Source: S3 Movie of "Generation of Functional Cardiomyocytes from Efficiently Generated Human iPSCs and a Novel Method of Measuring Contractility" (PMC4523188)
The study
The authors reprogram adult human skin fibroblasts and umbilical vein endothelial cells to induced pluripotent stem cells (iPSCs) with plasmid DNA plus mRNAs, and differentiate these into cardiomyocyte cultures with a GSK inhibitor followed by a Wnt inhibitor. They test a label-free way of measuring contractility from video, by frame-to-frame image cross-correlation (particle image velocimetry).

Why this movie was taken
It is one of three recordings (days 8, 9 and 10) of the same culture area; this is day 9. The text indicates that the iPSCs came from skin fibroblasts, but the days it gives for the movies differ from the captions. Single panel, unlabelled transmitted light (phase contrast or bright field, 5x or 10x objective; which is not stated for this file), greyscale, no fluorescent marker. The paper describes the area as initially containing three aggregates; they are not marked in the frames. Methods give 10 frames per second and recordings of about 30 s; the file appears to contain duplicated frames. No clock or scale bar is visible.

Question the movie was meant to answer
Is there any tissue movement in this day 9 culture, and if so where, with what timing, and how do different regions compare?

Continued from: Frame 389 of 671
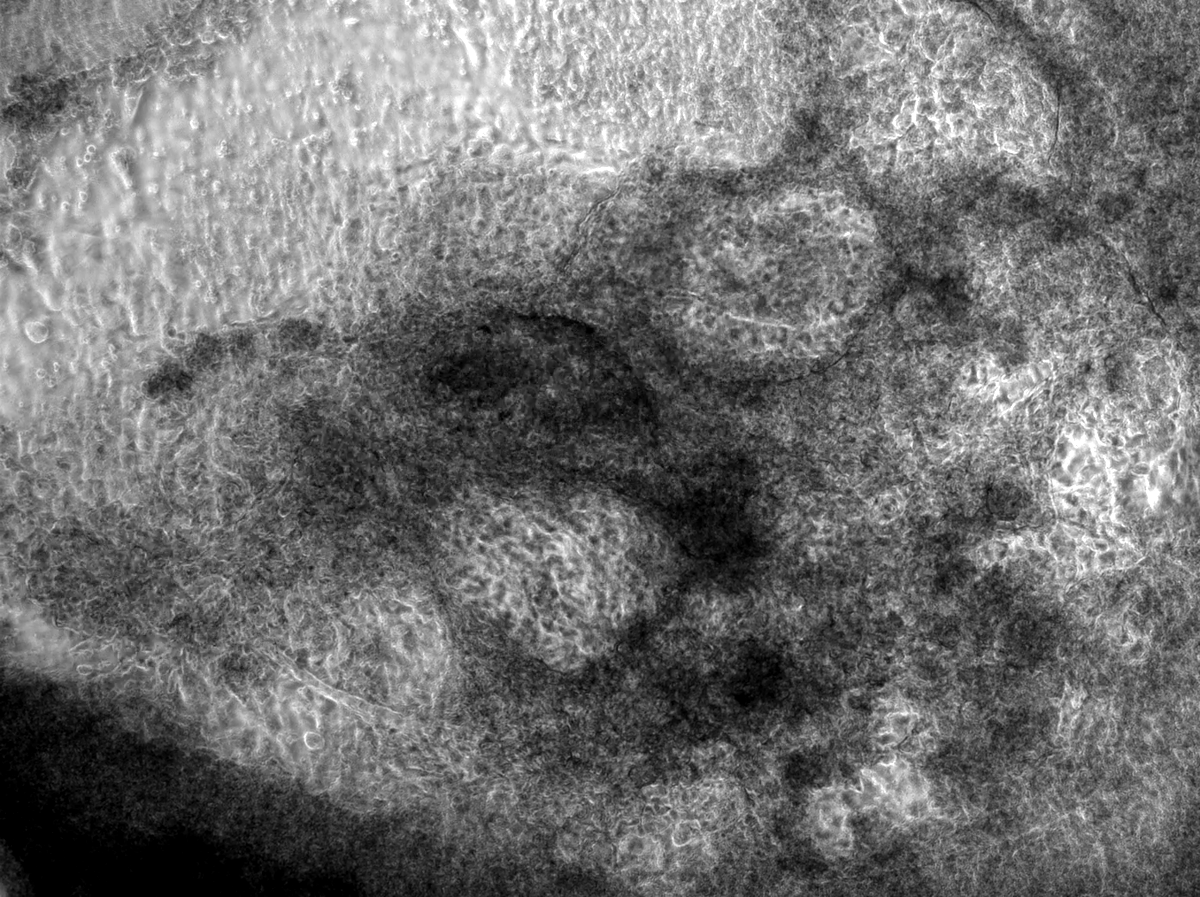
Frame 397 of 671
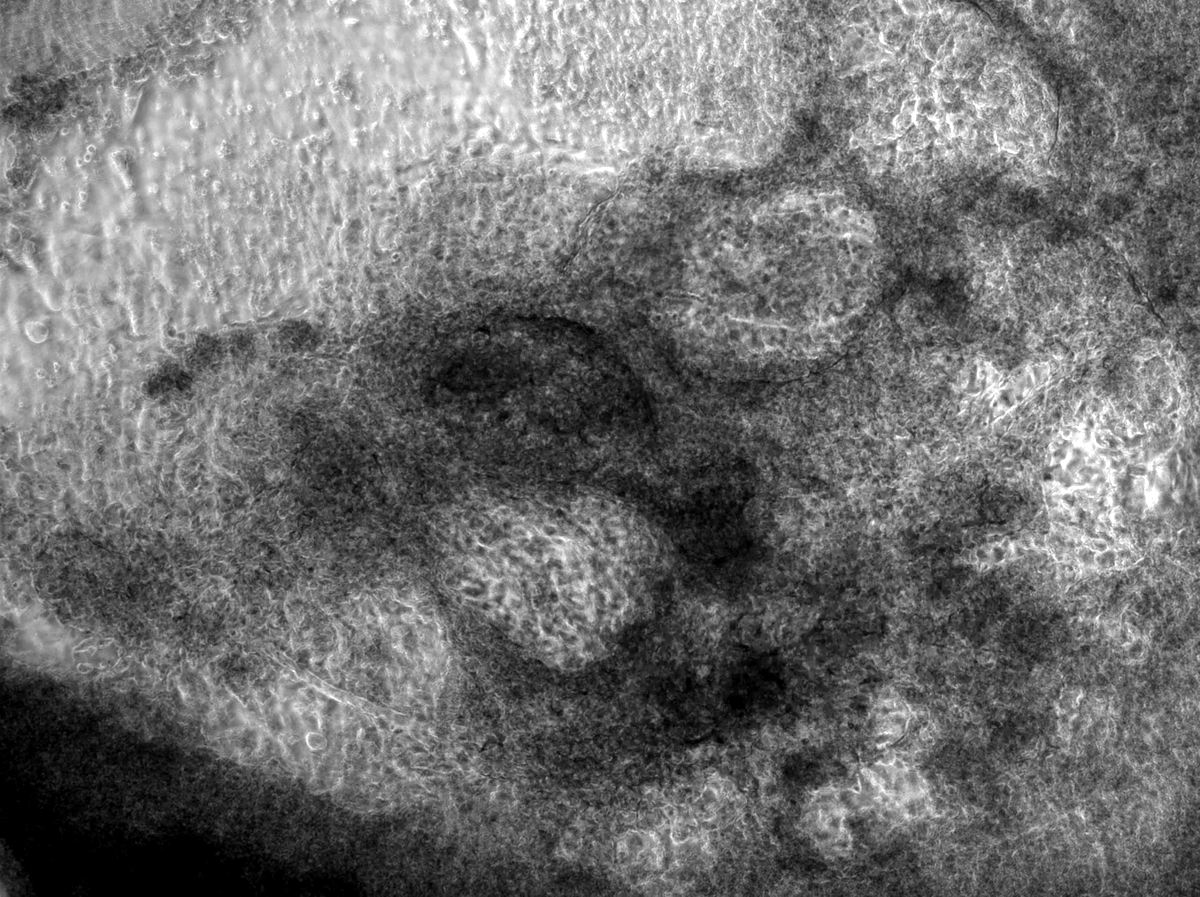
The two sides contract one after the other, and the flank contracts twice. The flank, ridge and upper island complete their own stroke by frame 391, while the lower clump and lower band stay near rest and the dense clump is merely tugged toward the ridge. As the flank starts to let go, the lower clump shortens, nearly fully displaced by 395. By 397 the band's small dark patch and the open patches have been drawn toward the dense clump, creases sharpen around the lower clump, and the flank, half released, has gathered again.

The band's pause since the last beat is therefore about 46 frames, near 2 s, but the flank's was only 38. The lower clump follows the flank by about six frames, probably 0.3 s, far longer than the one-step lag when the beat starts at the clump. Slow or blocked conduction into the band, or two weakly coupled pacemakers, would explain this; the flank's second contraction suggests that excitation returns from the band. The translucent sheet stays still, so even this double beat neither recruits nor visibly drags it.

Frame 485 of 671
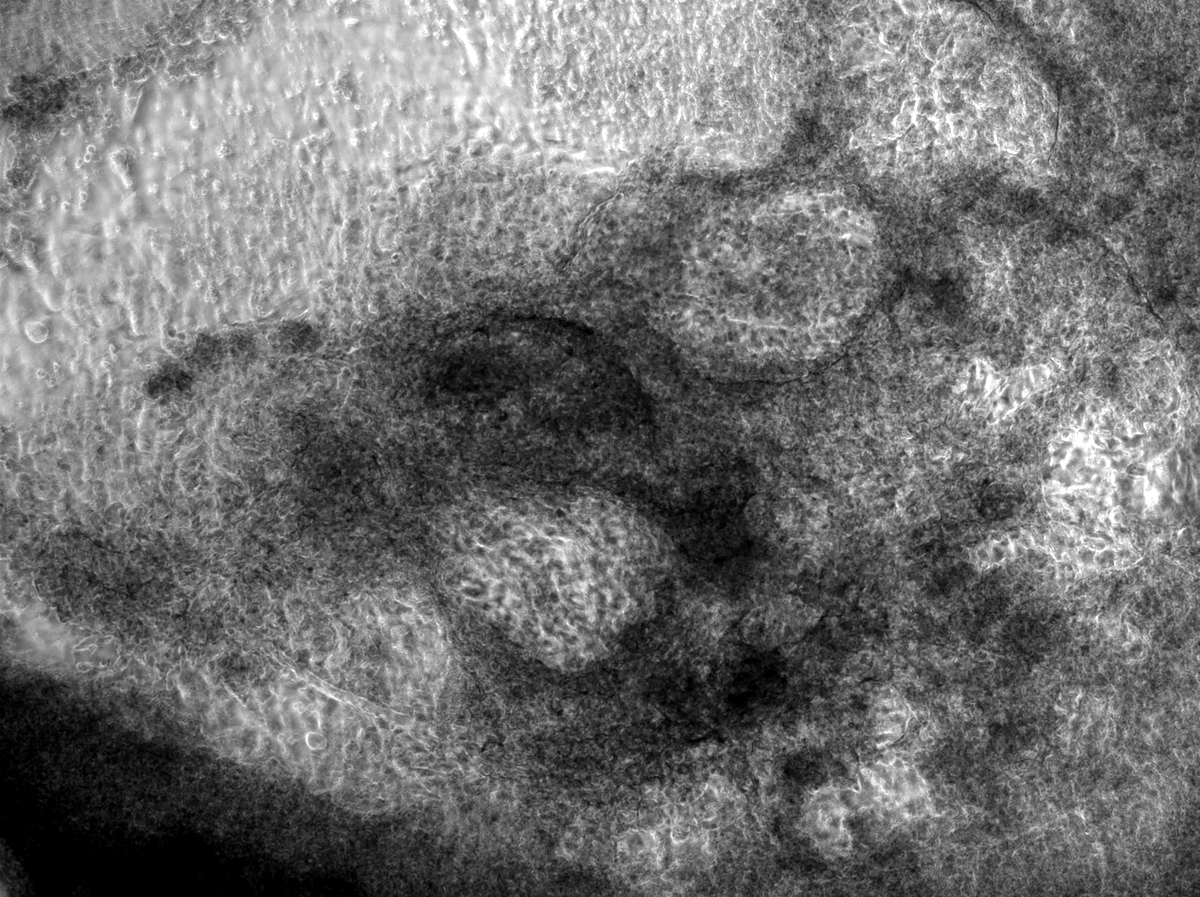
The cardiac tissue fires in quick succession and then settles into shared, more even beats. New contractions start near frames 417, 429, 455 and 481, each visible at the lower clump first and at the flank one sampled step later. The second is very early, about 12 frames or 0.55 s after the one before: the flank has nearly relaxed and gathers again, but the band is still contracted, so its two beats fuse into one long shortening that is half released only near 444. An ectopic firing or re-excitation from tissue that recovered sooner could cause such a beat; the movement cannot distinguish them.

The next intervals are both 26 frames, probably 1.2 s, and no flank-only contraction interrupts them, so the two sides are coupled one to one again. Flank cells bunched at frame 457 have half loosened by about 464 and the band by about 470, a shorter lag than the ten frames of the early beats. The current frame shows every active region contracted.

The translucent sheet is not recruited, and no gross reshaping is visible.

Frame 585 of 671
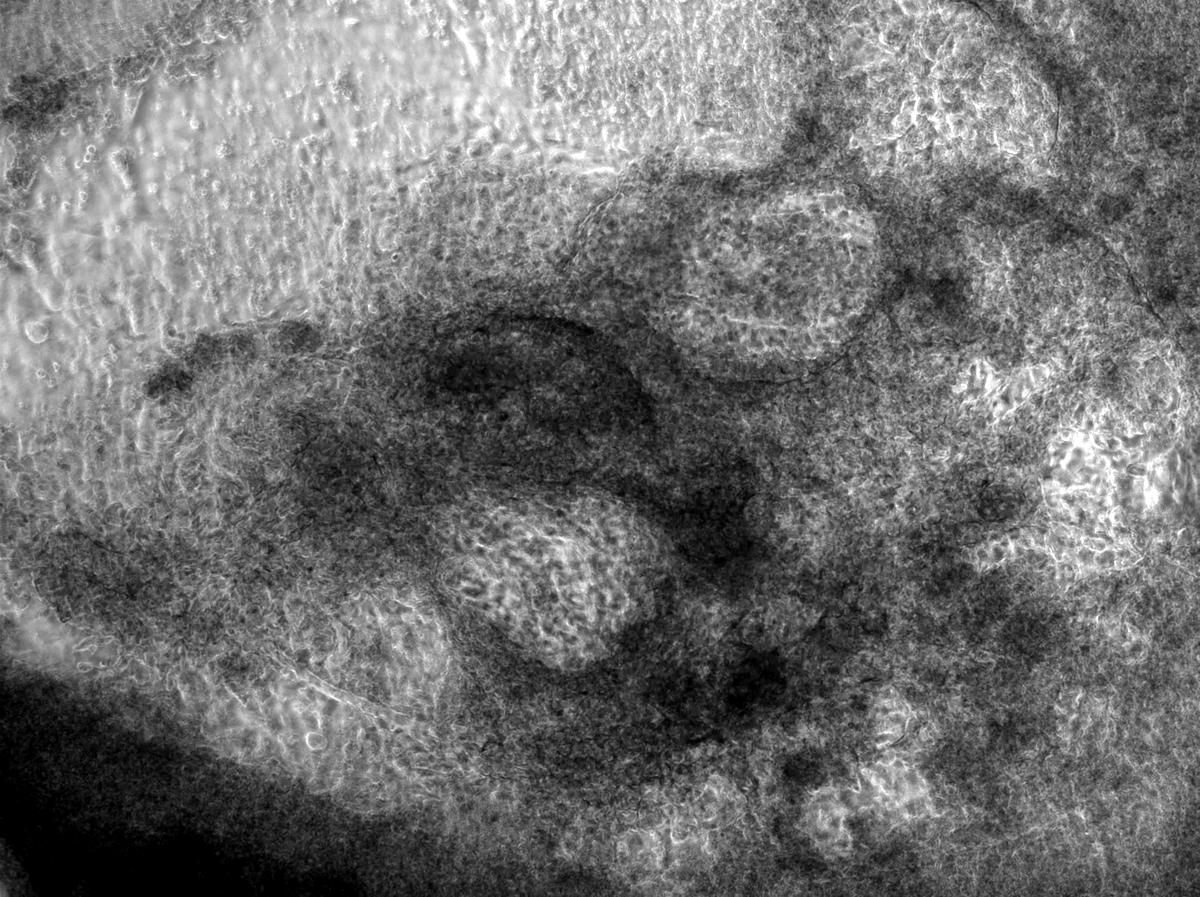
The cardiac tissue keeps a steadier, shared beat. Contractions start near frames 507, 531, 555 and 583, at intervals of about 23 to 28 frames, probably 1.0 to 1.3 s, and the flank never contracts alone. Each beat still begins on the lower clump's side. At frame 555 the lower clump has made most of its stroke and the dense clump and lower island about half, while the flank, outer patch and upper island rest; two frames later the flank and band are both almost fully contracted. The lower clump's side therefore probably paces the whole culture now, with the flank captured before it can fire by itself.

The band still lets go after the flank, but the lag has shortened: at 563 the flank is half released and at about 568 the band is, near 0.2 s. The band's contraction now lasts about 12 to 13 frames instead of the 17 of the early beats. Action potentials and calcium transients often shorten when beats come closer together, which may explain this. In the rests between beats the lower clump stays a little nearer its contracted place than early in the recording, so relaxation may be slightly incomplete. The translucent sheet stays still.

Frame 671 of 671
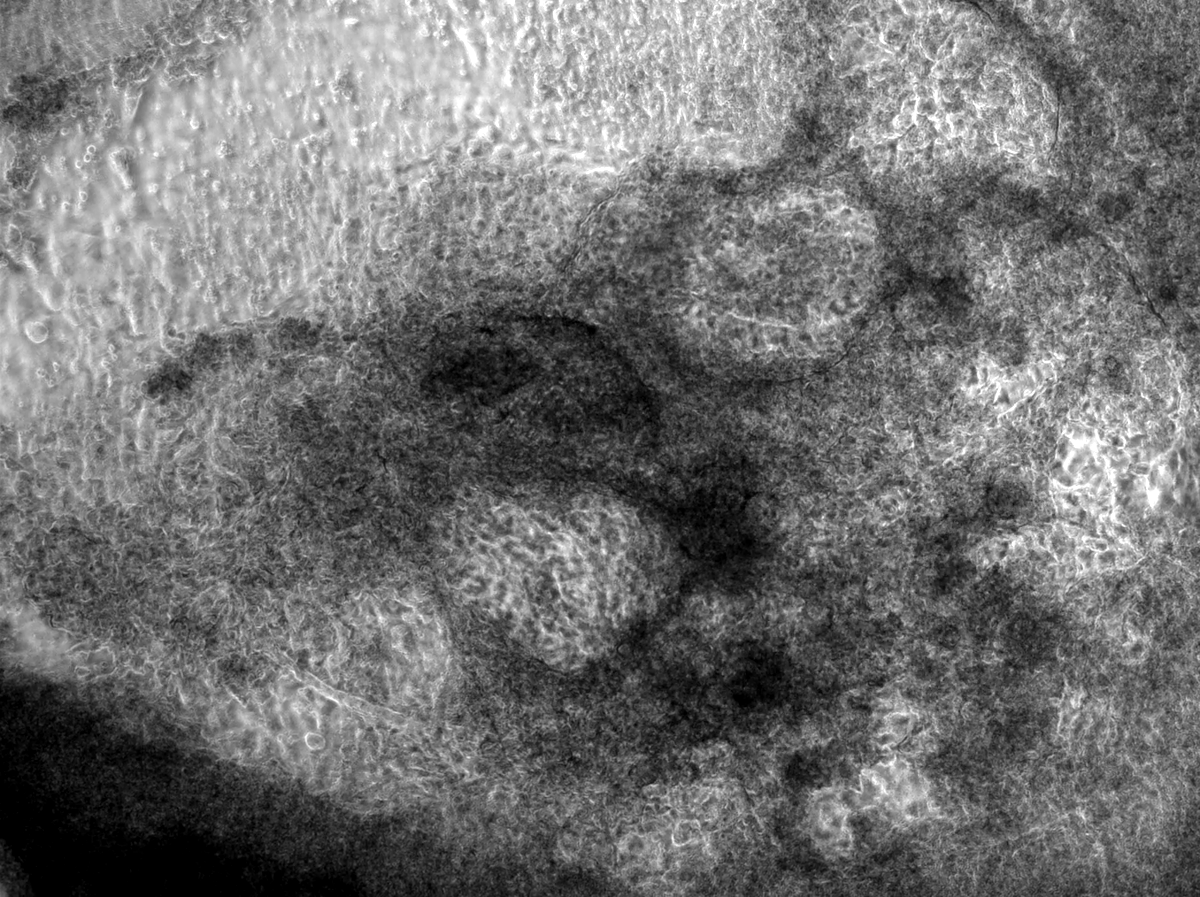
The cardiac tissue fits in three more beats, starting near frames 607, 633 and 653, and ends the recording almost relaxed. The last comes early, about 20 frames after the one before, near 0.9 s. The band had just recovered, so both sides still contract fully, unlike the fused early beat near 429. In each beat the lower clump shortens first and the flank, band and open patches follow within two frames; the flank contracts as often as the band, so coupling remains one to one.

An earlier firing of the pacemaking myocytes near the lower clump would explain the early beat simply, because its order is unchanged. The flank again lets go first, about four or five frames before the band, and the tissue is nearly still by the end. The small offset of the resting lower clump toward its contracted place persists, which fits slightly incomplete relaxation at the faster rate or slow creep of the tissue.

Across the movie, two regions that sometimes fired separately come to beat together from the lower clump's side, while the translucent sheet never visibly joins.

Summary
Young cardiomyocytes in this day 9 iPSC culture probably depolarise spontaneously; each calcium rise would drive myosin to shorten coupled cells and drag softer neighbours. The recording opens as a beat is releasing.

Two regions contract. One is a strip from the outer edge through the flank and ridge to the upper island; the other is the lower clump with the band and open patches. In the film the flank starts 27 contractions and the lower clump and band 24, about 54 and 48 per minute if the file spans 30 s (about a tenth slower if it spans 33.5 s). Most beats begin at the lower clump, with the flank about two frames (0.1 s) behind.

The flank starts first at frames 29, 169, 195, 265 and 389, and the lower clump follows 4 to 10 frames later. At 195, 265 and 389 the flank contracts fully and then again with the band. Two pauses of about 2 s, near 231 to 275 and 349 to 395, occur only in the lower clump and band. After an early beat near 429, beats are shared, mostly every 23 to 28 frames (1.0 to 1.3 s), with another early one near 653.

The flank releases first; the band lags by about 10 frames early and 4 to 6 later. The translucent sheet stays still.

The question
The movie answers this largely. There is strong, repeated movement in the flank, ridge, both islands, both clumps, the band and the open patches, but not in the translucent sheet. Frames 113 to 115 and 349 to 351 show a beat starting at the lower clump and reaching the flank. Frames 29 to 35, 195 to 203, 265 to 277 and 389 to 397 show the flank starting first. Frames 143 to 161 show the band releasing late, and 429 to 444 a fused early beat.

The regions are therefore coupled, but not always one to one. Displacement cannot separate myocytes from dragged cells or locate depolarisation, and I cannot assign the three aggregates.

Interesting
1. The flank can contract without the band. This could be two pacemakers with weak coupling, or conduction that is delayed or blocked on the way into the band; block at narrow or fibroblast-rich junctions is known in other human iPSC cardiomyocyte cultures under fast pacing (PMC6610482). The flank contracts again when the band follows 6 to 10 frames later, but not when it follows about 4 frames later, which hints at refractoriness. I am confident of the separate contractions, not of their cause. Fast voltage or calcium imaging across the lower island, with local pacing of each side, would decide.

2. The band holds its contraction longer than the flank and, in the early beats, pulls the lower clump past its resting place. That favours prolonged active shortening over passive viscous lag. The contraction shortens from about 17 to 12 or 13 frames as the beats become more frequent, while the lower clump rests roughly a tenth of a stroke nearer its contracted place. Calcium transients in both regions at fixed pacing rates would test this.

3. The translucent sheet neither beats nor visibly stretches beside moving tissue. It may be non-cardiac, uncoupled or firmly anchored. Its stillness is clear; its identity is unknown. Troponin and connexin 43 staining, plus local pacing, would distinguish these.

